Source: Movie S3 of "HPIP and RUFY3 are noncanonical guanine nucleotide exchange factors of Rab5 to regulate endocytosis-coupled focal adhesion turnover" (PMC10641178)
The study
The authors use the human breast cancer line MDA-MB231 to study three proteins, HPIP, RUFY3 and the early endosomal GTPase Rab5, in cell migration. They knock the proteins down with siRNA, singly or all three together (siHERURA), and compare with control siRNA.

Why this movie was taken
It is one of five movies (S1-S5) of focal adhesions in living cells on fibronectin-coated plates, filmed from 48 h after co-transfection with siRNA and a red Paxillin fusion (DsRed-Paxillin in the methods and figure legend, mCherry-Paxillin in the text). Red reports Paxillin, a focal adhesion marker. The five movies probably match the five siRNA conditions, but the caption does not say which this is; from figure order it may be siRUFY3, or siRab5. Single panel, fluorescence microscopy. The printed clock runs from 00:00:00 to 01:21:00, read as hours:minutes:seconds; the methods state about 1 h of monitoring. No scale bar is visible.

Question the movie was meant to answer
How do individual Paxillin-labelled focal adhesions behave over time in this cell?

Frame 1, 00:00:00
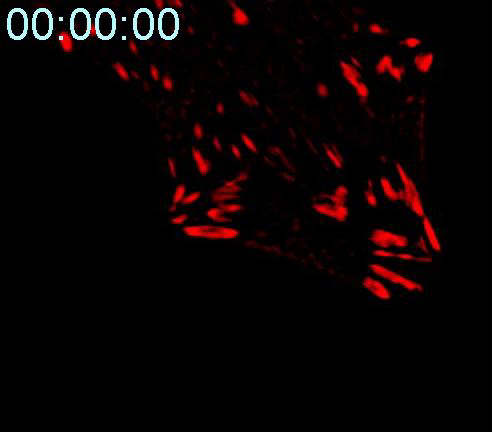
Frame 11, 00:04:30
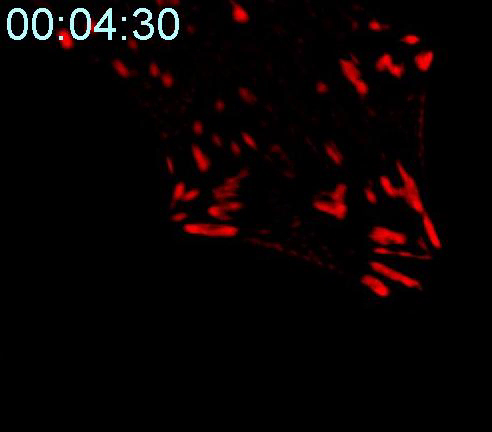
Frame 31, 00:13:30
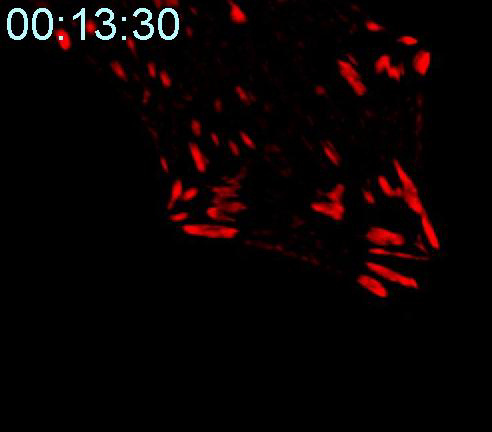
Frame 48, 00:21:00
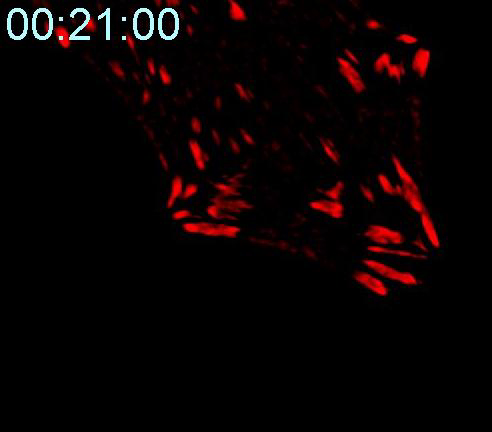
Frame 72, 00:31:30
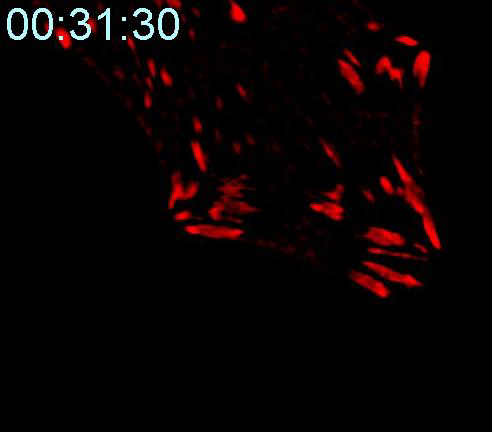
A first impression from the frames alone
Inner plaques appear to creep toward the cell interior while the outer corner tips hold. Seen: between the start and about 01:05 several inner plaques end up displaced inward relative to the bar-like plaque and the outermost upper-corner plaque, by roughly a tenth to a fifth of the bar's length. This is more than the shift of the corner tips. The notes attribute early shifts to drift and report little sliding. Established: fibrillar or loosely bound adhesions can move centripetally with actin flow. Inference: the plaques that creep may be those with weaker matrix grip, and several of them are also the ones that fade. Loss at the outer end could mimic movement.

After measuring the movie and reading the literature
Some inner adhesions creep inward; others only shrink
In one breast cancer cell, two of four inner grip patches that seemed to creep inward really did move by well under a micrometre in about 80 minutes, while the other two mainly lost their outer end as they faded.

First, what went against the finding. Of the four plaques named as creeping, two fail the reader's own test. The twin streak and the oval lose 10 and 14 px at the outer end while the inner end moves about 1 px, so they mainly erode from outside as they fade; a shift of up to 4-5 px is not excluded, and saturation may exaggerate the oval. The bar, used as a fixed mark, itself moves about 5 px. Creep did not predict fading (rho 0.10, p 0.76, n=12), so weak grip is unsupported.

What stands: the long upper-corner plaque (14/10 px, outer/inner) and the elongated plaque (16/10) advance at both ends, as do two unnamed ones, the forked (8/7) and zigzag (5.5/5.4) plaques. Leaving out any registration tip does not remove this, a planted 8 px shift was recovered, and dimming alone gave none. Overall 6 of 14 hand-measured plaques and 5 of 21 automatically tracked survivors moved at least 4 px inward at both ends by 65 min; one of the 21 moved outward. The automatic tracker did not confirm the zigzag or the forked plaque.

Timing matters. The two biggest movers do not shift as rigid bodies: the upper-corner plaque first loses its outer end and then grows inward, and the elongated plaque first grows inward and then loses its outer end. Only the forked plaque advances both ends in step throughout. Outer plaques show a related behaviour, inner-end growth of up to 32 px with the outer end still. Inference: adhesions turn over under an inward pull and differ in how well the outer end holds. Actin, force and integrin were not imaged, and one label cannot separate sliding from treadmilling.

It is not special to this condition as far as can be seen. The movie matches the siHPIP panel of Fig. 6A. Both-end inward movement also occurs in S2 (2 of 5 plaques) and in the control S1 (about 2 of 5, one clear), and one S2 streak goes outward. S4 and S5 were not tested in this way. One cell per condition allows no claim about knockdown.

The paper, as far as read, reports intensity loss and rates, not displacement; the image of Fig. S3 could not be opened. Sliding in moving and stationary cells is already stated in PMC6639384, and sliding with disassembly in PMC11217342. This is an ordinary, slow case of roughly 0.2-0.7 um in 80 min.

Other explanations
1) One-ended outer loss mimicking movement: right for 2 of 4 named plaques; not for the other 2. As whole explanation about 10%. 2) Treadmilling (inner assembly plus outer loss) rather than sliding: favoured for upper-corner and elongated plaques because ends alternate, though their intensity patterns also shift; one label cannot settle it. Forked plaque fits rigid sliding best. 3) Drift or registration: not enough; results survive leaving out any one tip, and neighbours differ in direction and size. 4) Dimming or display: dimming gives no shift; saturation could give 1-3.5 px, and up to 9.5 px at the oval's outer end, so the oval's retreat may be overstated. 5) Uniform contraction of the lobe: inconsistent, p 0.036 in 25 patches but p 0.32 in 11 hand-picked patches. 6) Effect of HPIP loss: not testable with one cell per condition, and the control shows the behaviour too.

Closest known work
Nearest opened: PMC6639384 (passages): says focal adhesions slide in migrating and stationary cells, citing Smilenov 1999 and Zamir 2000 (not opened). Same phenomenon, other cell types. PMC11217342 (opened, passages): induced centripetal sliding with disassembly within about 10 min after KANK1 activation, with contractility measured; here slower, spontaneous and without force data. PMC8007706 (opened, passages): faster inward sliding with a beta3 integrin mutant, 0.2 um/min scale. PMC3312244 opened, no match for the words searched. PMC8921176, PMC12642665 seen in search only. What is left as new: only a per-plaque description in one siHPIP-matching MDA-MB231 cell; no new principle.

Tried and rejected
Global phase correlation and centroid-median registration, biased by inward growth. First 81 min leave-one-out, spoiled by a segmentation jump of the long corner plaque; redone without it. Automatic overlap segmentation merges touching plaques and is used only as a cross-check. Direct correlation of the oval jumped to a neighbour. The bar as fixed mark. Creep as predictor of fading. My earlier statement that S1 showed no clear creep is withdrawn after a check.

